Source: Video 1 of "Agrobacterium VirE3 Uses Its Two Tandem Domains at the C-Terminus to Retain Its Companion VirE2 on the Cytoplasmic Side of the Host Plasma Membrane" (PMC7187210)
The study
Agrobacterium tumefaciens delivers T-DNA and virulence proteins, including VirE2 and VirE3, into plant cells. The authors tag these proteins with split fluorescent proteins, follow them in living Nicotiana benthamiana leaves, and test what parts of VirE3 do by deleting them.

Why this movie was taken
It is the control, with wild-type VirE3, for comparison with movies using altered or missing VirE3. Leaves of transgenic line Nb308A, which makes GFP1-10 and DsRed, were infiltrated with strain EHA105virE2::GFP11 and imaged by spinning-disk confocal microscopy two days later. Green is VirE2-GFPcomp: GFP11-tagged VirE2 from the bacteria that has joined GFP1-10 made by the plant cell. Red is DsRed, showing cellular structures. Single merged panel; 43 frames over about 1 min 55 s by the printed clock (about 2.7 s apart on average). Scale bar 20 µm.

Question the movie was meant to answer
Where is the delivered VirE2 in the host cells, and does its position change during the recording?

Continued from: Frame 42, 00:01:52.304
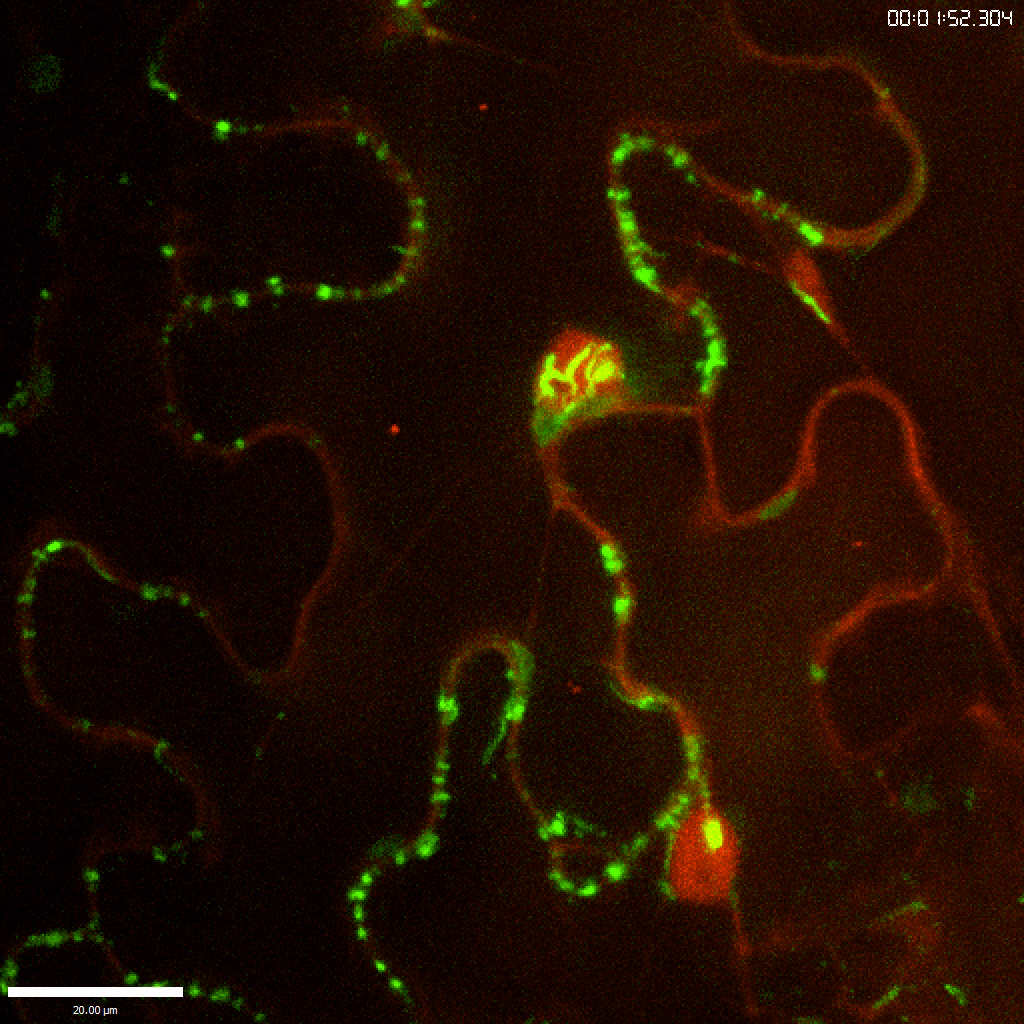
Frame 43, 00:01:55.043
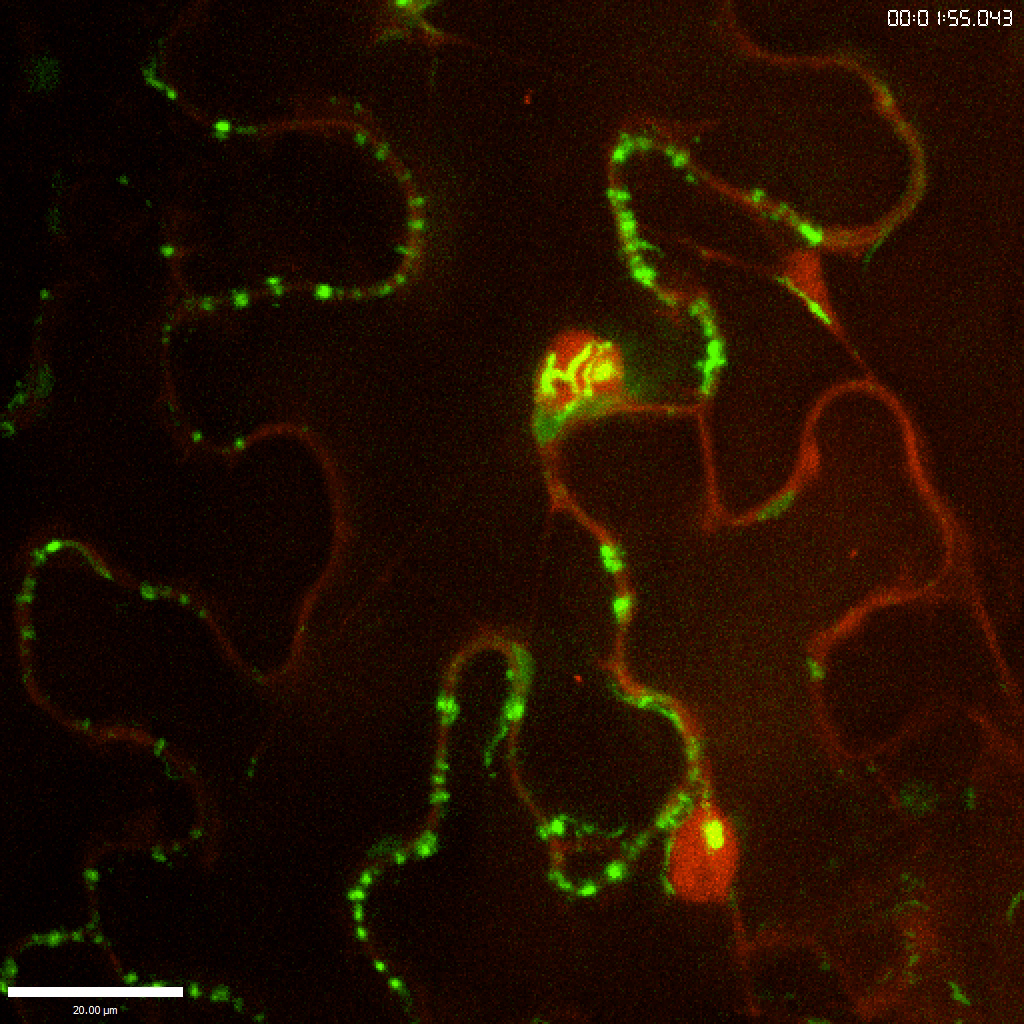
The nuclear change is slowing while thin cytoplasmic filaments go on moving. In the central nucleus, the sinuous filaments keep almost the same side-by-side arrangement and the newly arrived branch holds its place, but the compact body is still slightly smaller. That fits a nucleus that is turning or shifting in depth, though it does not rule out unwinding of the body. The lower nucleus keeps its bright body and the VirE2 along its flank.

In the upper lobe, the filament beside the swollen cytoplasm now reaches about 2 µm farther toward the lobe's interior, its other end nearly fixed, as if straightened or brought into focus. Near the lower right, rods vanish and others appear, so streaming or focus is still changing what is seen there.

Over the whole recording, most border puncta stayed anchored while filaments moved in both directions, probably on actin–myosin-driven streaming. VirE2 lay within both nuclear outlines before filming began, and more reached the central nucleus during it; some stayed there, but passage through the envelope was never resolved. What VirE3 contributes requires the comparison movies.

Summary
Agrobacterium has already exported VirE2 into these leaf epidermal cells, where joining GFP1-10 makes it fluoresce. Two pools behave differently. Most puncta at the cell borders keep their places from 0 s to 1:55, apart from slight whole-field drift, so they are probably anchored at or near the host membrane. Rods and filaments in the cytoplasm move at about 0.8–3 µm/s, a pace that suits actin–myosin-driven streaming. One leaves the central nucleus by about 16 s, VirE2 in the border below draws up to the same nucleus by 30 s, and another filament reaches it between 38 and 49 s. Others stop, bend or draw back, such as the upper-lobe filament at 63–66 s.

Both nuclear outlines hold VirE2 from the start. Part of the filament that arrives by 49 s goes back up the strand, but much of it settles by 1:03 as a loop over the compact body and is still there at 1:36. A second filament touches the nucleus only from 1:08 to 1:17, and a short rod arrives after 1:41 and stays. From 1:36 to 1:55 the compact body shrinks and sinuous filaments show beside it, probably because the nucleus turned or shifted in depth.

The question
Delivered VirE2 lies in border puncta, in cytoplasmic filaments and within two nuclear outlines (0 s). Its position does change, but mainly in the filaments: compare 0 and 16 s for the outward run, 38–49 s for the approach, and 60–66 s for advance and recoil. About 70% of the bright spots outside the nuclei are still in place after some 100 s, against about 18% expected by chance.

The movie answers location and movement clearly for the cortical and cytoplasmic pools, but only partly for the nucleus: the loop could be import or VirE2 lying on the envelope, and one optical plane cannot separate them. VirE3 has been reported to bind VirE2 at the plasma membrane and also importin-α (PMC8639510), so it could act at either place. In the companion movies with altered or missing VirE3, only about 35–42% of bright spots hold position over a similar time, which fits a role in retention at the border; VirE2 bodies still lie within nuclear outlines there, so wild-type VirE3 does not seem essential for that. These are single fields, so both readings are provisional.

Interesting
First, the loop around the central nucleus's compact body follows directly from a filament's arrival: VirE2 signal above the body more than doubles between 46 s and 1:03. I am confident that VirE2 from the cytoplasm was added to this nuclear outline, but not that it crossed the envelope. Earlier split-GFP work found VirE2 filaments mainly in the cytoplasm, with a few in nuclei (PMC8213393). Fast z-stacks with a nuclear-envelope marker, plus photobleaching of the nucleus beforehand, would test this.

Second, puncta crowd some border stretches and are nearly absent from others, notably along the right-hand borders. This may map where bacteria attached, or membrane regions that retain VirE2. The patchiness is clear, though depth may contribute. Labelled bacteria and a membrane marker, imaged in three dimensions, would distinguish these.

Third, the lower nucleus moves roughly 3 µm relative to nearby border puncta, mostly in the first minute, and its bright VirE2 body moves with it. This suggests that the body is held within or on the nucleus while the cytoskeleton repositions it. I am fairly sure of the movement, not the cause. Actin or myosin inhibitors, with uninfected controls, would test it.

